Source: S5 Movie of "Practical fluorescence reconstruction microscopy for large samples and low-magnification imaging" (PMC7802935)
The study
The authors train a neural network (U-Net) on paired transmitted-light and fluorescence images of cultured cells, then have it predict the fluorescence from the transmitted-light image alone. They compare predictions with real fluorescence for several markers and cell types.

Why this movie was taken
It is the F-actin example among the tests of fine structures. Living human umbilical vein endothelial cells (HUVECs, from a line stably expressing VE-cadherin:mCitrine) were stained with the live F-actin dye SiR-Actin and imaged with a 20x objective. Left panel: DIC (grey), the network's input. Next: real F-actin fluorescence, the ground truth (green). Next: network prediction (red). The far-right panel appears to be the overlay, yellow where both agree; the caption lists only the first three panels, and the colours are read from the paper's other figures and movies. Each panel is 890 µm wide; 20 min per frame, four frames, printed clock 00:00 to 01:00 (apparently h:min). No scale bar.

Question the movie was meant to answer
How does the F-actin image predicted from DIC compare with the real F-actin signal in the same cells over time?

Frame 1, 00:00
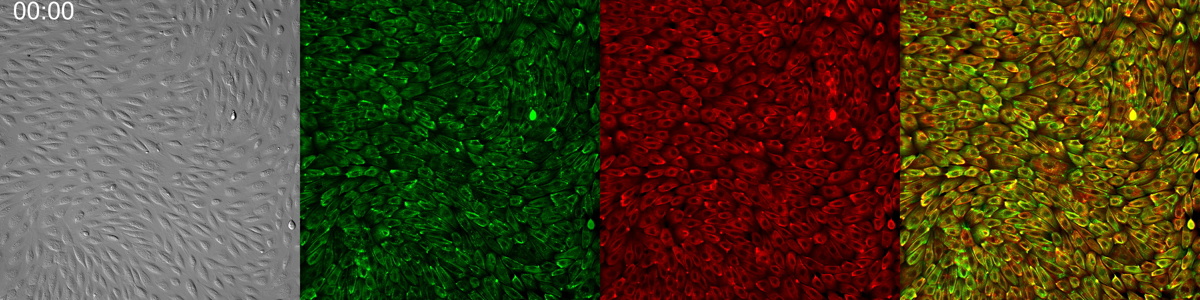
The system is a crowded monolayer of living HUVECs, the cells that line the umbilical vein. In endothelium generally, actin filaments form a cortex under the membrane, a belt coupled through catenins to VE-cadherin at junctions, and contractile stress fibres. Together they set cell shape, carry tension between neighbours and help keep the barrier closed. SiR-Actin, a jasplakinolide-based dye, brightens on binding these filaments. DIC instead reports gradients in optical path, so the network must infer actin from cell shape and thickness. The test is whether that inference holds as the cells move.

At the start the sheet is nearly continuous, and its spindle to oval cells line up with their neighbours in patches whose direction changes across the field. Crowding probably produces this order. The clearest break, roughly 40 µm across, surrounds a rounded, actin-bright cell at the field's edge. In most cells, F-actin is concentrated in a peripheral rim around a dim centre; a companion movie of the same field places the nucleus in that centre. The prediction recovers these rims, the cell orientations and the opening, but it is smoother and misses some of the cell-to-cell differences in actin signal. A second compact cell, on an intact part of the sheet, is intense in both signals; it could be mitotic, dying or loosely attached. Just beyond it, over granular relief in DIC, the network predicts bright actin patches that the dye matches only partly, so it may be misreading that relief.

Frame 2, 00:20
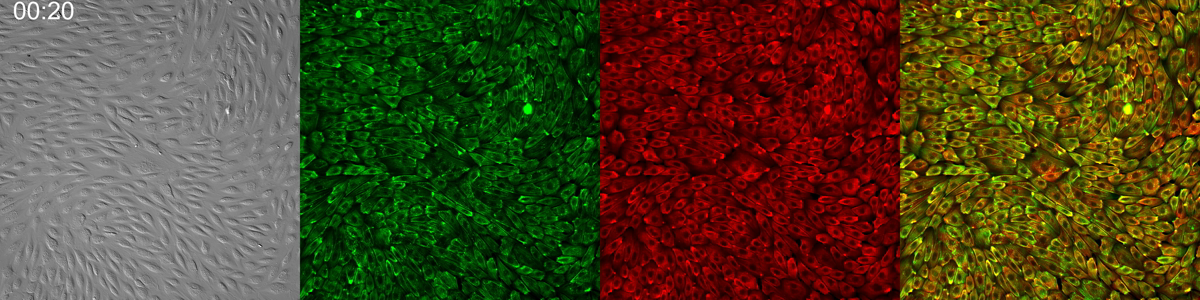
Over 20 minutes the endothelial sheet becomes more nearly closed and keeps its patches of alignment while individual cells shift past one another, typically by about 10 µm. The bright, rounded cell at the field's edge is no longer visible as such, and low-actin cytoplasm now covers the opening around it. It probably flattened: in the companion nuclear movie a nucleus remains within about 10 µm and has enlarged, as expected of a spreading cell. Narrow clefts remain elsewhere.

The other compact cell moves by roughly 20 µm and stays intense in both signals, with no division or blebbing resolved, so its state stays open. A new actin-bright cell has appeared near another edge and is matched by the prediction. Elsewhere, actin still rims most cells, probably because cortex and junctions keep their overall layout while their filaments turn over.

The prediction follows these shifted outlines, but its errors move too. The patches beside the rounded cell have weakened while the dye there has risen to match. A predicted glow brightens mid-sheet inside a large, granular cell, which has two nuclei in the companion movie, and another bright patch appears at the edge; the dye is only average or dim at both. Granular cytoplasm may be misleading the network. Typical dye signal rises by about a quarter and the prediction by about a fifth. The network never sees the dye, so dye loading or display scaling could contribute, and neither rise alone means filament assembly.

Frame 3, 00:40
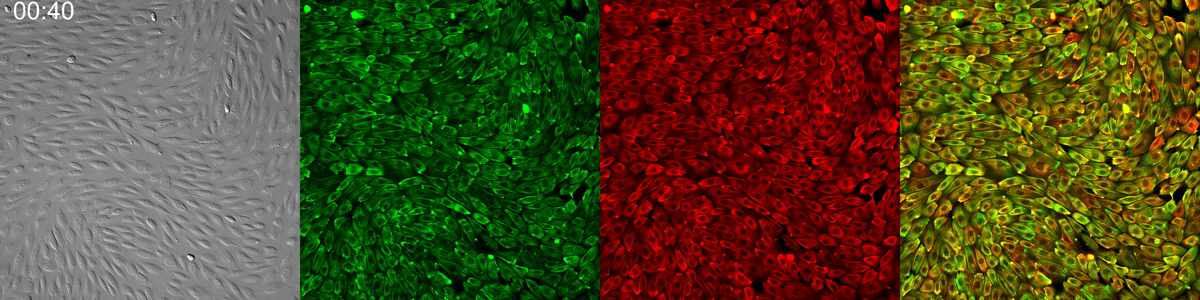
The endothelial sheet is locally losing continuity. Along one edge of the field, two small clefts have widened within 20 minutes: one near a corner into an opening of about 2,300 µm², another into gaps of about 900 µm². A gap of similar size lies lower in the sheet. Dye and prediction are both dark there, and so is a companion VE-cadherin movie of the same cells, so these are probably real openings. Actomyosin tension may be pulling cells apart where VE-cadherin adhesion is weak, but cell migration or detachment could do the same.

Away from the gaps, one elongated cell has rounded up for mitosis: actin now forms a bright cortical ring in both dye and prediction, and the companion nuclear movie shows its chromosomes condensed into a plate. In animal cells generally, a stiff, rounded actin cortex makes room for the spindle (PMC3763371). Other compact bodies need not be mitotic. One beside the lower gap is bright in DIC, dye and prediction, and its nucleus was absent 20 minutes earlier while its neighbours kept theirs, so it may have settled onto the sheet.

The earlier rounded cell remains strong in both signals. The predicted glow in the large mid-sheet cell has subsided to its starting level, but the unmatched patch near the edge has persisted since 00:20, so an error can last at least 20 minutes. Elsewhere, cells keep their actin rims and local alignment.

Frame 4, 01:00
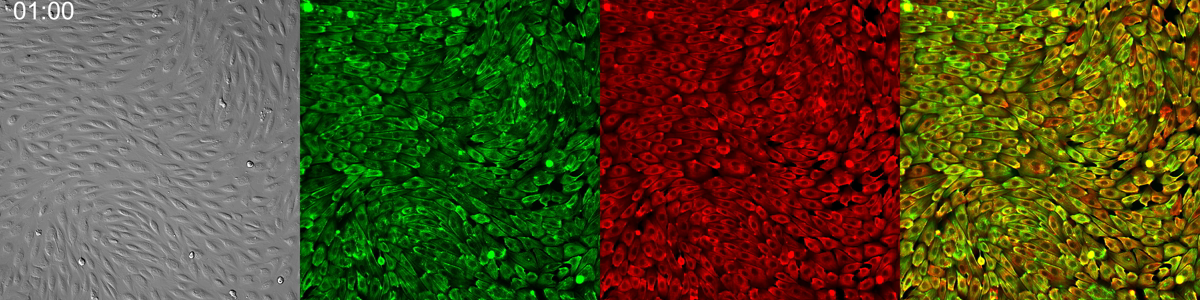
The endothelial sheet is remodelling its openings, with a net gain in open area. Along the field's edge, the gap region now holds several separate openings, with ragged cell margins and thin bridges between them, and the corner opening has narrowed. The lower gap has largely filled with dim signal. Neighbours probably spread thin lamellae over it; in endothelium, junction-associated lamellipodia can form new VE-cadherin adhesions (PMC5738342).

The mitotic cell has left its rounded state and flattened back into the sheet; the companion nuclear movie shows two separating chromosome masses in its place, so it divided within 20 minutes. Elsewhere another elongated cell has rounded up, with an actin ring in dye and prediction and compacted, bar-shaped chromatin, probably a second mitosis. The compact, round cell beside the edge openings is different: it appears with an extra, unremarkable nucleus while its neighbours keep theirs, so it probably settled there. Near another edge, a compact body has become granular and lobed in DIC with a small, bright nucleus, perhaps dying.

The earlier rounded cell still stands out in both signals. The unmatched edge patch has faded, but granular material lying on the sheet nearby now yields bright predicted actin where dye is weak, so DIC texture can still mislead the network. The prediction tracks rims, gaps and rounded cells well. In some cells, however, streaky dye signal outweighs it, perhaps stress fibres that DIC barely reveals.

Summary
Endothelial cells line vessels as a thin sheet. In endothelium generally, cortical actin, junctional belts coupled to VE-cadherin and stress fibres balance tension against adhesion, so cells can move while the barrier stays closed. Here SiR-Actin reports filaments, and DIC reports the relief from which the network infers them. Companion movies of the same field report nuclei and VE-cadherin.

At 00:00 the HUVECs form a crowded, nearly continuous monolayer of elongated cells, aligned in patches, with actin-rich rims around dim nuclear centres; one opening surrounds a rounded cell at the edge. By 00:20 that cell has probably flattened into the opening, and only narrow clefts remain. By 00:40 openings tens of micrometres wide have appeared near one edge and lower in the sheet, and a cell has rounded with an actin ring and a metaphase plate. By 01:00 that cell has divided and reflattened, and a second cell has rounded, probably for mitosis. The lower opening has largely filled with dim signal, while the edge region holds several openings crossed by thin bridges; open area has grown overall. Most of the sheet keeps its organisation, so the remodelling is local.

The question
The movie answers it partly. In all four frames the prediction recovers cell outlines, actin rims and orientation, and it follows the openings and the mitotic actin ring. In these compressed, display-scaled frames, dye and prediction correlate at about 0.7 throughout. Local structure holds near 0.7, but agreement in brightness averaged over tens of micrometres varies and falls to about 0.37 at 01:00. The prediction smooths differences between cells and underrepresents some streaky signal. Bright patches that the dye matches poorly appear beside the rounded cell at 00:00, in a large binucleate cell at 00:20, at the edge at 00:20 and 00:40, and over granular material at 01:00. Typical dye signal rises by over half in the hour, the prediction by about a quarter. Shape is therefore predicted better than filament content. Four frames at this magnification cannot establish accuracy for single fibres.

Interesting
1. Openings form and partly close within 20 minutes. They are dark in dye, prediction and the companion VE-cadherin movie, so I am fairly confident of the openings, but not of the cause. It could be reversible junction failure followed by lamellar spreading. Imaging VE-cadherin:mCitrine every minute, with and without ROCK inhibition, would test it.

2. Compact, bright cells become more numerous, from two clear ones in DIC at 00:00 to about six at 01:00, and they are of several kinds. One divided, one is probably mitotic, and others bring an extra nucleus and may have settled from above; a granular one may be dying. Illumination or the dye could add stress, since natural-product-based actin probes can alter actin dynamics (PMC12684325). A caspase reporter, minute-scale imaging and undyed or less illuminated controls would separate these.

3. Aligned patches meet in curved, swirl-like regions, clearest in the lower sheet at 00:40 and 01:00. Crowded elongated cells may order like a nematic, and mismatched orientations might concentrate stress where gaps open. The alignment is clear; a link to gaps is a guess. Mapping orientation defects, traction forces and gap positions over many hours would test it.

